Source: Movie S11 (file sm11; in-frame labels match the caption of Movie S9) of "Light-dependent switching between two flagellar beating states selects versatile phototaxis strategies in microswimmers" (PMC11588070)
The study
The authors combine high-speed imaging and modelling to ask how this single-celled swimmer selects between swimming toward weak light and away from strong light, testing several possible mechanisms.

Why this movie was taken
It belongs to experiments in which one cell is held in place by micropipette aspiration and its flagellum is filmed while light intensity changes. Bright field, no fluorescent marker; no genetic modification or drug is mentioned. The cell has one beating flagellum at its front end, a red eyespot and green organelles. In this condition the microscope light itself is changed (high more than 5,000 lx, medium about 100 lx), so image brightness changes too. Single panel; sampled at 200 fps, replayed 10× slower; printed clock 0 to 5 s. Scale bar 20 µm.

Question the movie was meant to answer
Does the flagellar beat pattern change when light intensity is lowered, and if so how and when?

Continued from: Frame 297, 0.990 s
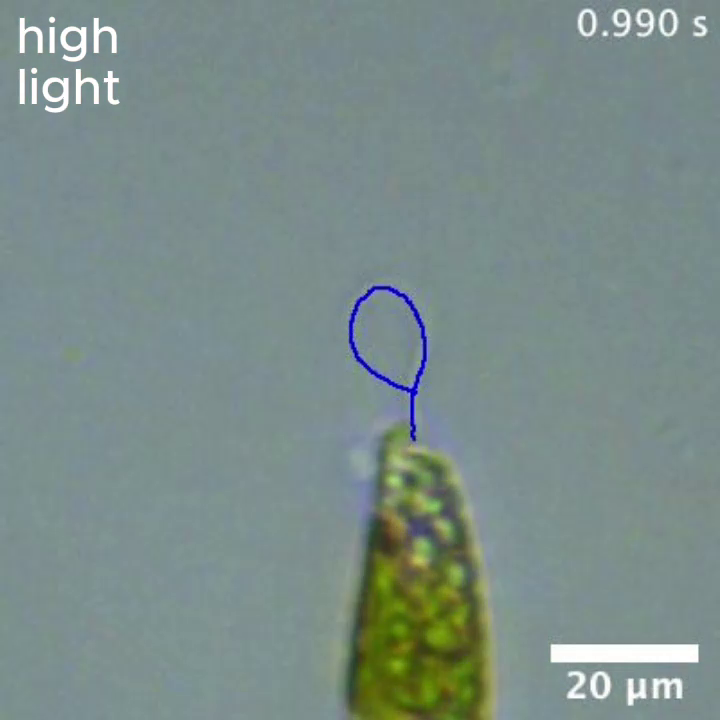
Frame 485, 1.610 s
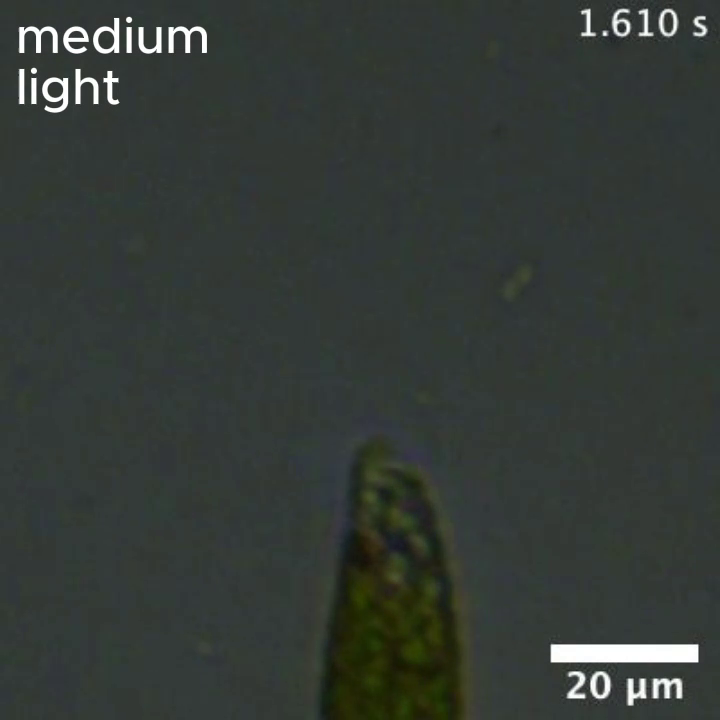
The flagellum switches beat: it gives up the lasso ahead of the tip and beats in loops swept back along both flanks. At 1.00-1.04 s the lasso first opens, its free end reaching up to about 8 µm behind the tip on the eyespot flank. From 1.05 s closed loops return ahead of the tip, but each cycle now takes only 30-40 ms, about 28 Hz, and peak reach shrinks from about 22 to 12-14 µm by 1.22-1.26 s. At 1.280 s the flagellum appears on both sides of the tip. From 1.32 to 1.52 s one loop extends up to 18 µm out on the flank opposite the eyespot and a smaller one lies on the eyespot flank, both up to about 15 µm behind the tip. The flagellum therefore probably wraps across the front, hidden by the body between them. The loops swell and shrink about every 39 ms, so it keeps beating near 26 Hz.

The light does most of its falling by 1.10 s, holds until 1.41 s, then steps down again. The swept-back beat thus begins during a plateau, about 0.35 s after dimming started. In other work, cell cAMP changes within 100-200 ms of a light change (PMC13024336), fast enough to rebias the dyneins, though the messenger here is unknown. In the authors' free-swimming film, loops beside the front are the beat for swimming and the forward lasso the beat for turning, so dimming probably releases this cell from turning.

After 1.52 s the flagellum is untraced. The cell drifts about 2 µm toward the eyespot side, probably with the hold.

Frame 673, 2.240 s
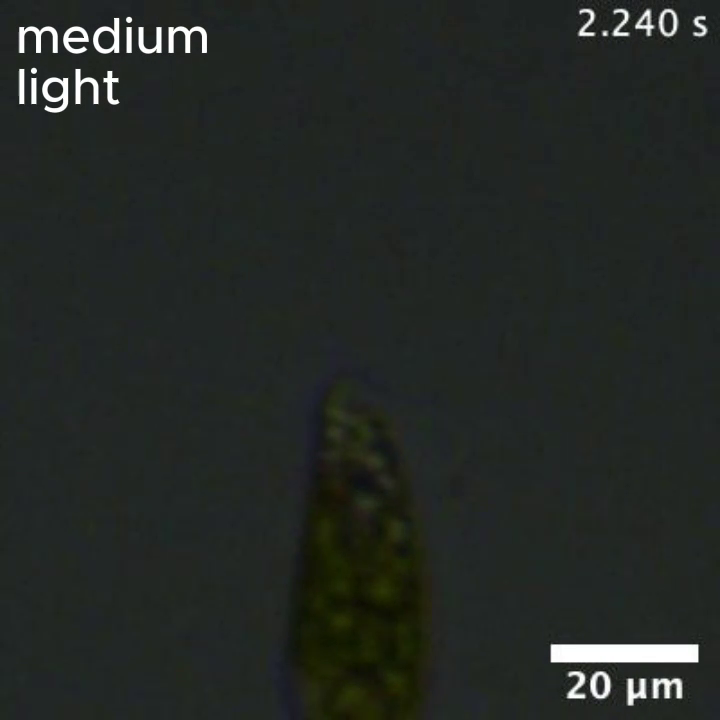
The flagellum most likely goes on beating in its swept-back posture, although it is no longer traced. With the hold's vibration allowed for, the fluid flickers beside both flanks near the front at nearly twice the background level, while the space ahead of the tip is quiet. The forward lasso, so plain in high light, has therefore probably not returned. A faint line near the tip at 2.240 s on the flank opposite the eyespot agrees.

Fluid still streams rearward past the front. A rod-like particle ahead of the cell runs from about 26 to 8 µm ahead of the tip between 1.57 and 1.71 s, roughly 130 µm/s, and a dark one may move nearly 40 µm rearward between 1.820 and 2.140 s. The flagellum is probably pumping this flow, although pipette suction or chamber flow could do the same.

The cell shifts back and forth, then ends about 10 µm forward and 4 µm toward the eyespot side. The hold or stage probably drifts, since the cell also keeps its fast vibration. The eyespot keeps its flank, so the cell has not rolled. The light comes down in steps, at about 1.75 and 2.2 s, so this is not yet a steady-state response.

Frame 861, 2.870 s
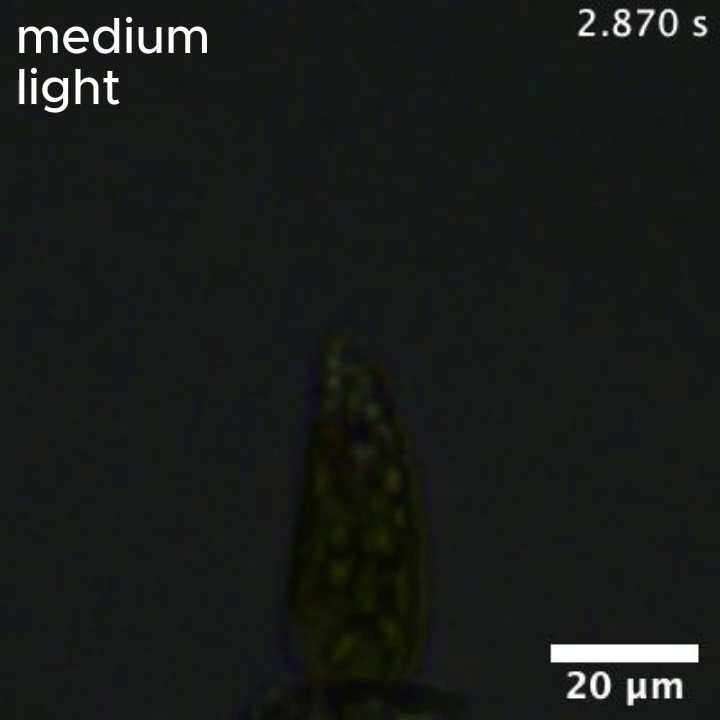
The cell sits in the dimmest light of the movie, steady from 2.34 to about 2.9 s, and its flagellum is nearly invisible. Weak flicker remains beside both flanks near the tip and none stands out ahead, so a continued swept-back beat is more likely than a return of the lasso, but the contrast here is the poorest of all. A very faint arc skirting the front on the flank opposite the eyespot at 2.760 s fits that posture.

The cell's front jitters sideways by about 2-4 µm between views. As the cell moves forward by several µm near 2.8 s, what is probably the pipette rim comes into view behind it and jitters in step with the cell. Both the fast jitter and the slow advance therefore belong to the hold or stage, not to the cell sliding under flagellar force, and they tell nothing about thrust. The eyespot stays on its flank, so there is no sign of rolling.

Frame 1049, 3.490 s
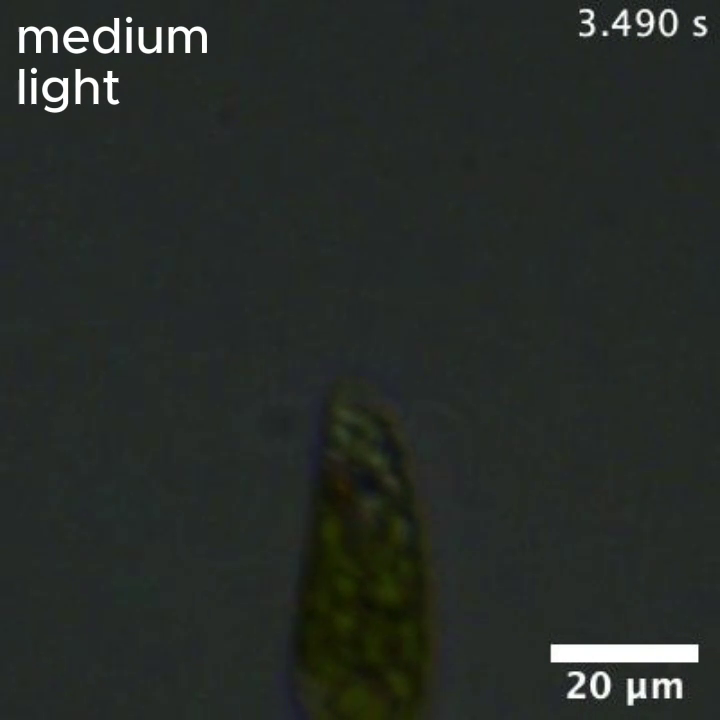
The flagellum keeps its sideways beat about 2 s after dimming began. Flicker beside both flanks at the level of the tip is again nearly twice background, while the fluid ahead of the tip stays quiet. At 3.180 s a weak loop about 8 µm deep stands out roughly 13 µm from the flank opposite the eyespot, level with the tip, and at 3.390 s a weak arc lies on the same side, closer in. Dynein bending has probably stayed rebiased, as in the earlier swept-back posture. The signal is too weak for a reliable frequency. A dark spot on the eyespot flank at 3.490 s may be flagellum or a particle.

The front wobbles about 2 µm sideways and drifts in and out of focus together with the pipette rim, so this is vibration of the hold rather than a sign of beating. Cell and rim also move rearward together, about 6 µm. The eyespot keeps its flank.

The field brightens again from about 2.9 s, in small steps, though it stays far below its high-light level. If the lamp was readjusted, this modest rise did not bring the lasso back; camera gain could also explain it.

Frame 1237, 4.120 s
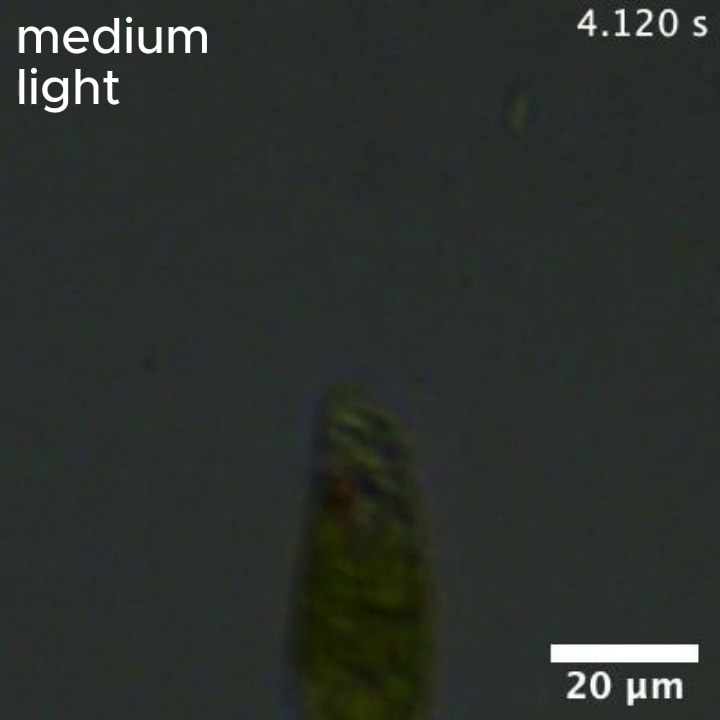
The flagellum keeps its sideways beat in medium light, now about 3 s after dimming began, so the change is more than a brief startle. Flicker persists beside both flanks near the tip, about 1.7 times background, with none above background ahead of it. A faint arc runs from the tip across the notch at 3.600 s, and a faint line about 8 µm long leaves the tip toward the flank opposite the eyespot at 3.810 s. No forward lasso appears, which favours lasting rebiasing of dynein bending, although single strokes could still be missed and frequency remains unreadable. A bright spot 10-12 µm out on that flank at 4.020 and 4.120 s may be flagellum seen end-on or a particle.

Fluid still passes the cell. A bright particle about 40 µm ahead moves rearward at 50-60 µm/s between 4.01 and 4.13 s, and a dark one on the eyespot side also appears to move rearward and outward. This fits continued flagellar pumping, though background flow remains possible.

The field settles to a steady medium level by about 3.8 s. The front moves in and out of focus with the vibrating hold, without rolling.

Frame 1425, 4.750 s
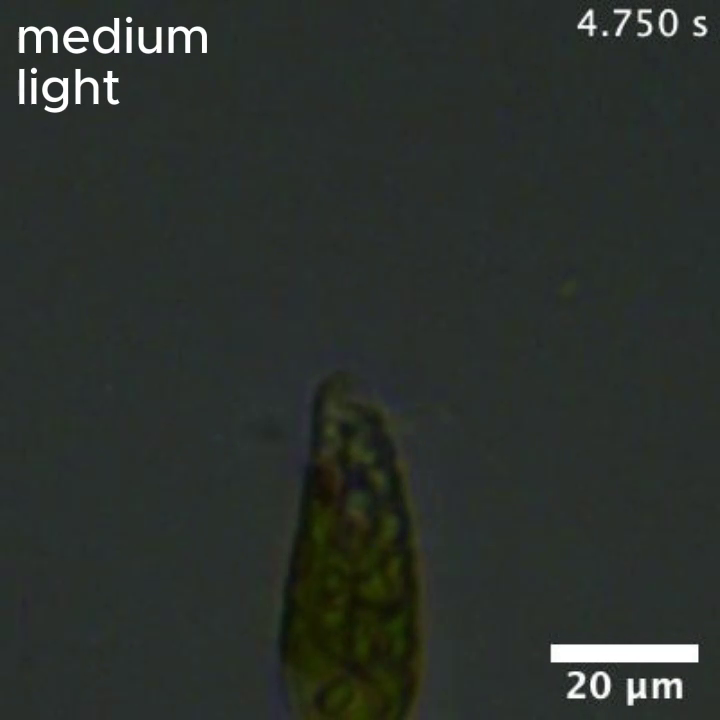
The flagellum still beats sideways in steady medium light, nearly 3.8 s after dimming began. A faint line 7-10 µm long leaves the tip toward the flank opposite the eyespot at 4.220, 4.540 and 4.640 s, and a weaker one lies beside the notch at 4.750 s. Flicker stays about 1.5 to over 2 times background beside both flanks, and no forward lasso appears. These repeated signs strengthen the case for lasting rebiasing of dynein bending, though beat frequency stays unreadable. A dark smudge about 7 µm off the eyespot flank at 4.750 s may be distal flagellum wrapped across the front, or a particle.

Fluid is still drawn past the cell. Two bright particles in turn move rearward and toward the eyespot side. The second speeds up from about 75 µm/s some 40 µm ahead of the tip to over 100 µm/s by 20 µm ahead. That acceleration favours flagellar pumping over uniform background flow, although depth differences could contribute.

The eyespot keeps its flank. The whole visible body moves in and out of focus with the hold, so this motion says nothing about thrust.

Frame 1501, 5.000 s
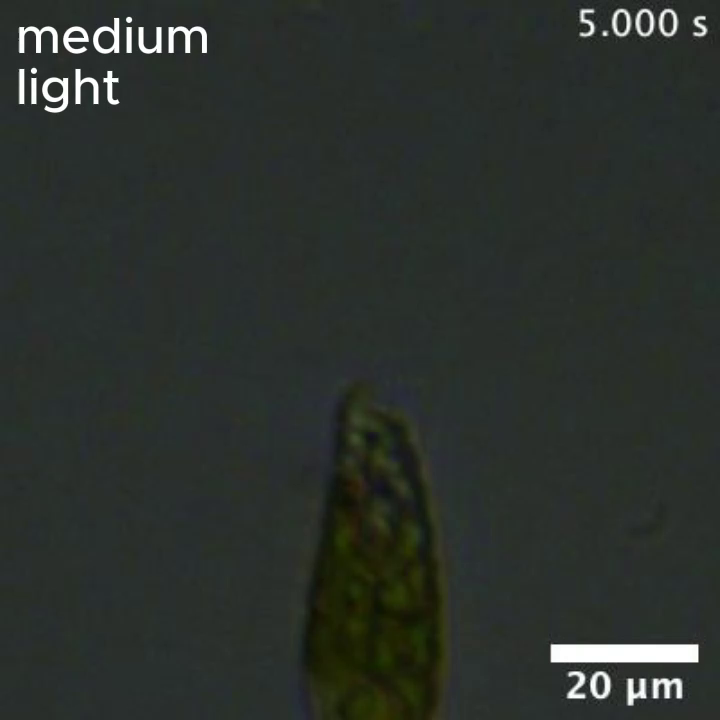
The flagellum is probably still in its swept-back beat 4 s after dimming began. It shows only as a weak line at the notch at 4.870 s and as flicker beside both flanks, about twice background and stronger than ahead of the tip; no forward lasso is resolved. A faint particle near the flank opposite the eyespot appears to move rearward, which would fit continued pumping, but it is too weak to measure. A curved object some 28 µm out is probably debris.

The front jitters about 2-3 µm sideways, and at 4.920 s oblique stripes, probably pellicle strips, come into focus, so the hold also vibrates in depth. The eyespot keeps its flank.

Overall, dimming was followed by a shift from a forward lasso of about 20 Hz, through faster strokes of shrinking reach, to a sideways, swept-back beat within about 0.35 s. This beat was directly traced near 26 Hz until 1.52 s and probably lasted to the end. Because this is the posture of the swimming beat, the cell has probably relaxed from a strong-light turning beat into the one used to swim, through rebiased dynein bending. This is one cell, and the final frequency remains unreadable.

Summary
*Euglena* beats a single flagellum bent by dynein and shaped out of plane by its paraxonemal rod. The pipette prevents rolling, so dimming is a direct stimulus. In high light the flagellum throws a lasso ahead of the tip about 20 times per second (21-23 Hz early, 50 ms repeats from 0.64 to 0.92 s), with bends travelling outward from the base. The lamp begins to fall at 0.93-0.94 s and does most of its drop by 1.10 s, then steps down further. Loops stay ahead of the tip until 1.27 s, but cycles shorten to about 35 ms and reach shrinks from over 25 to 12-14 µm. From 1.28 s, and clearly by 1.32 s, the flagellum instead loops beside both flanks, probably wrapping across the front, near 26 Hz until tracing ends at 1.52 s. Later, flicker beside both flanks with no forward lasso suggests this beat lasts to 5 s. In the authors' free-swimming film, the forward lasso is labelled the beat for turning and flank loops the beat for swimming, so dimming probably shifts the cell from turning to swimming. Fast body jitter, near 43 Hz, is shared with the pipette rim and is vibration of the hold, not recoil.

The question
Yes, in this cell. The beat changes from a forward lasso to swept-back loops on both flanks, about 0.35 s after dimming starts, after a transition of faster, shorter strokes that begins within roughly 0.1 s. The traced change is secure from 1.28 to 1.52 s. Persistence afterwards is probable: activity remains beside the flanks and none is seen ahead, but the light is lowest at 2.34-2.9 s and single strokes could be missed. A partner movie run the other way, medium to high light, shows flank loops first and a forward lasso afterwards, in a second cell, so each beat seems tied to light level. Limits are one cell, no undimmed control, 10 ms sampling, later frequency unreadable, and light that changed in steps and partly rose again from 2.9 s.

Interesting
1. The switch is graded before it is abrupt: beat frequency rises from about 20 to 28 Hz and reach halves before the flagellum folds back. Axonemal gain may change first and bend direction later. Confidence is moderate for the sequence, low for the cause. Test: trace many cells at 500 fps or more across a clean light step.

2. The fold-back comes about 0.35 s after dimming starts, while the light is on a plateau. Other work finds cAMP changes within 100-200 ms of light changes (PMC13024336), so a falling second messenger could set the delay; a light threshold is the alternative. Confidence is low. Test: infrared imaging with an independent stimulus, varied step sizes, and knockdown of the photoactivated cyclase.

3. Fluid still runs rearward past the front in medium light: a particle moves at about 130 µm/s at 1.57-1.71 s, and another speeds up from about 75 to over 100 µm/s as it nears the cell at 4.42-4.70 s. Swept-back loops may pump well, as a swimming stroke should. Confidence is moderate because depth and suction are uncontrolled. Test: three-dimensional tracer velocimetry in both beats, with deflagellated controls under identical suction.

